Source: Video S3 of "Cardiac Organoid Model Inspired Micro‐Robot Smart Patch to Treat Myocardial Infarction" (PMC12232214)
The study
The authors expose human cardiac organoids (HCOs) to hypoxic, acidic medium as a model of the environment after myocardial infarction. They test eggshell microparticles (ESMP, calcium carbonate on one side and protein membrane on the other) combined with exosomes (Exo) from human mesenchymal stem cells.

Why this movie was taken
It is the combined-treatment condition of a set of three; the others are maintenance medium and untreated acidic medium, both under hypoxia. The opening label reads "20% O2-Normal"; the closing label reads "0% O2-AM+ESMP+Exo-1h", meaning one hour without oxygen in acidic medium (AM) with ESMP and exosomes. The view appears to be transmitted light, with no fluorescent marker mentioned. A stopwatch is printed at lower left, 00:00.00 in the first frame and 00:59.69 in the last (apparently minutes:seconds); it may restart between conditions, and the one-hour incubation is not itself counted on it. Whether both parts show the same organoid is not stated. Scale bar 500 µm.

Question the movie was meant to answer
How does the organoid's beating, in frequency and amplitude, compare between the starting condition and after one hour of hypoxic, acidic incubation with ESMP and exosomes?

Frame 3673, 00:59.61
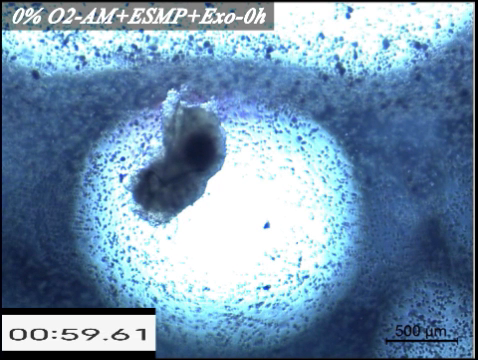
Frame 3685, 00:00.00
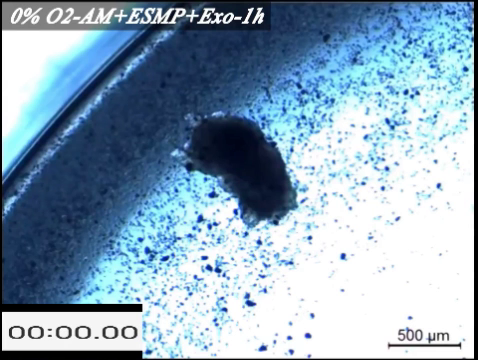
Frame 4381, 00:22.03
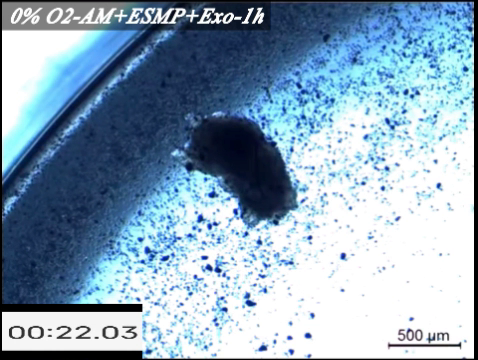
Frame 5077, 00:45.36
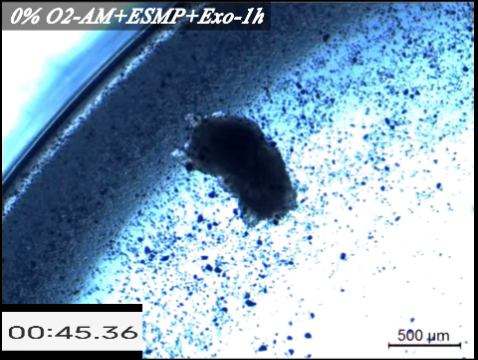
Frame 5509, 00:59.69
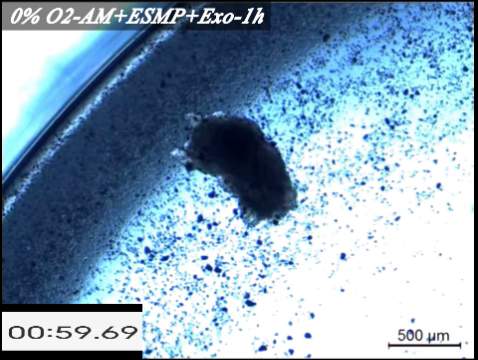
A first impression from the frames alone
After one hour the twitches keep one size while their timing breaks down, and they crowd into the first quarter of the minute. Seen (per the notes): clear jerks of about 3 µm near 0.4, 1.7, 9.3, 13.7, 29.3, 37.0, 53.7 and 59.7 s, with fainter ones near 3.7 and 5.0 s. Six of ten fall in the first 14 s, four in the remaining 46 s, and the last ones are as large as the first. The opening group is spaced 1.3 to 2 s, close to the earlier beat period of about 2 s, before long silences. Inference: impulse generation or exit from a pacemaking region fails more than the contractile response. The early cluster may be the tail of a burst, or a reaction to being moved, stirred, warmed or briefly reoxygenated for imaging. If handling provokes beats, a one-minute count overstates steady activity.

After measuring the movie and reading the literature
Treated heart organoid twitches weakly, rarely and irregularly
After one hour without oxygen in acid plus the eggshell–exosome treatment, the one filmed heart organoid makes about eight to eleven visible, irregular twitches in a minute, each moving about a tenth as far as at the start; the apparent crowding into the first 14 seconds is not statistically convincing.

Two tests this finding needs could not be run: electrical or calcium recording, and full-rate frames. Everything below rests on one organoid, one minute and three images per second.

The organoid filmed after an hour without oxygen, in acidic medium with eggshell particles and exosomes, still contracts, but rarely and faintly. A motion template finds eight clear twitches, at the first reader's times, and three faint ones, one (20.4 s) missed before. Background patches do not share the motion. Intervals run from 1.3 to 16.7 s (CV 0.7-0.8), against 2.1 s (CV 0.14) at the start. Loss of regular timing is seen.

Seven of eight clear twitches move the tuft 1.6-2.1 µm, one 0.9 µm. The faint three may be full twitches caught late, so 'one size' is plausible, not proven. Could full-size twitches hide in the silences? The same sampling finds all 30 starting beats; missing 16 of 27 would require twitches of about a fifth of full size or less, assuming a similar twitch shape. Very small beats stay open.

The crowding claim fails. Six of ten in 14 s looks significant (p=0.014) only because the window was chosen afterwards; allowing any window, p is 0.17-0.70. Against my reading, intervals lengthen significantly if faint events count (p=0.004), but not for the clear eight (p=0.34). Other segments show at most a slight early excess. A handling effect is unproven.

The interpretation is not supported. Likeness among survivors does not show preserved strength. Displacement falls from 22 to 9 to 2 µm (start, 0 h, 1 h), and deformation with whole-body motion removed from 9.1 to 4.4 to 0.9 µm: about 90%, against 60-75% for visible beats. Re-posing leaves some doubt about the exact ratio. Contractile output is not spared; where rhythm fails is untested.

The untreated, acid-free hypoxic organoid (Video S1) also beats episodically, in nine groups, mostly pairs, 6.7 s apart, and weakens from 9.8 to 5.2 µm. Its starting rhythm was already uneven. Acid or treatment is thus not required; hypoxia as common cause is inference.

The paper states that frequency and amplitude fell and plots only frequency. All treated organoids sit near 27-30 beats/min at 1 h (Figure 2G), while this minute shows 8-11 visible twitches. Another minute, or tiny contractions lost here, could explain that: a question for the authors, not a demonstrated error. Weak, irregular or slowed organoid beating after oxygen loss with reperfusion is known; only the timing detail is new.

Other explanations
1. Impulse generation/exit fails more than the contractile response (first reader). FOR: 7 of 8 clear twitches are alike in size. AGAINST: deformation fell at least as much as rate; alike survivors do not show preserved strength. About 10%; decisive test (electrical recording, pacing) cannot be run.
2. Handling, warming or brief reoxygenation provoked an opening burst. FOR: two clear and two faint events in 5 s; interval trend p=0.004 with faint events; slight first-quarter excess in S3 0 h (12,9,10,9) and S1 normal (11,8,9,8). AGAINST: window-corrected crowding not significant; no excess in S3 normal (7,7,7,7), S1 1 h (5,4,4,5) or S2 normal (10,10,12,12). Time since handling is not stated. About 10%.
3. Missed full-size twitches fill the silences. AGAINST: the same sampling finds all 30 baseline beats (smallest 0.17 of maximum); with those sampled sizes, <=11 of 27 seen has P<=0.0001 at >=0.3 of full size, 0.26 at 0.2 and near 1 at 0.1. FOR: a very narrow synthetic twitch loses 5% of full-size and 33% of half-size events; a check assumes the baseline twitch shape. Under 5% for full-size beats; very small beats remain open.
4. Stage or particle motion. AGAINST: background does not move with the twitches. Under 1%.
5. Memoryless random twitching: interval CV 0.67-0.78 is near Poisson-like; compatible with the best explanation.

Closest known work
Nearest opened: PMC11063052 (by keyword): heart organoids after ischaemia-reperfusion fibrosis show diminished contractility and irregular rhythm; same pairing, but after reperfusion and fibrosis rather than one hour of hypoxic acid with treatment.
PMC11882745 (opened by keyword): ventricular organoids after hypoxia/reoxygenation show lower beat amplitude and prolonged intervals; same direction; no minute-long pattern in passages read.
PMC12232214 (source, opened): lower frequency and amplitude; no timing analysis in passages read.
PMC9499466 (opened by keyword): intermittent hypoxia slows beating of hESC-cardiomyocytes.
PMC6773847 (opened by keyword): beat-rate variability; no matches for bursts or pauses.
PMC8178324 (abstract only): interval synchronisation in clusters.
Searches on anoxic embryonic hearts returned nothing relevant.
Left as new: only the timing detail (irregular twitches with 6-17 s silences) in this condition, in 1 organoid.

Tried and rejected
Least-squares displacement in organoid and background; hidden pacemaker scan, p≈0.1. A periodogram peak at 0.55 Hz in the 38-53 s silence exceeded its white-noise limit (8.0 against 6.8), but with slower detrending it was not the leading peak (0.28 Hz led, and background patches show comparable low-frequency peaks), so hidden beating was not accepted. First displacement script returned nothing; rewritten with a passed sanity check. Automatic counts in S2 1 h (31 peaks) are noise (rms 0.55, no dominant component) and not used. Native frames were not available.

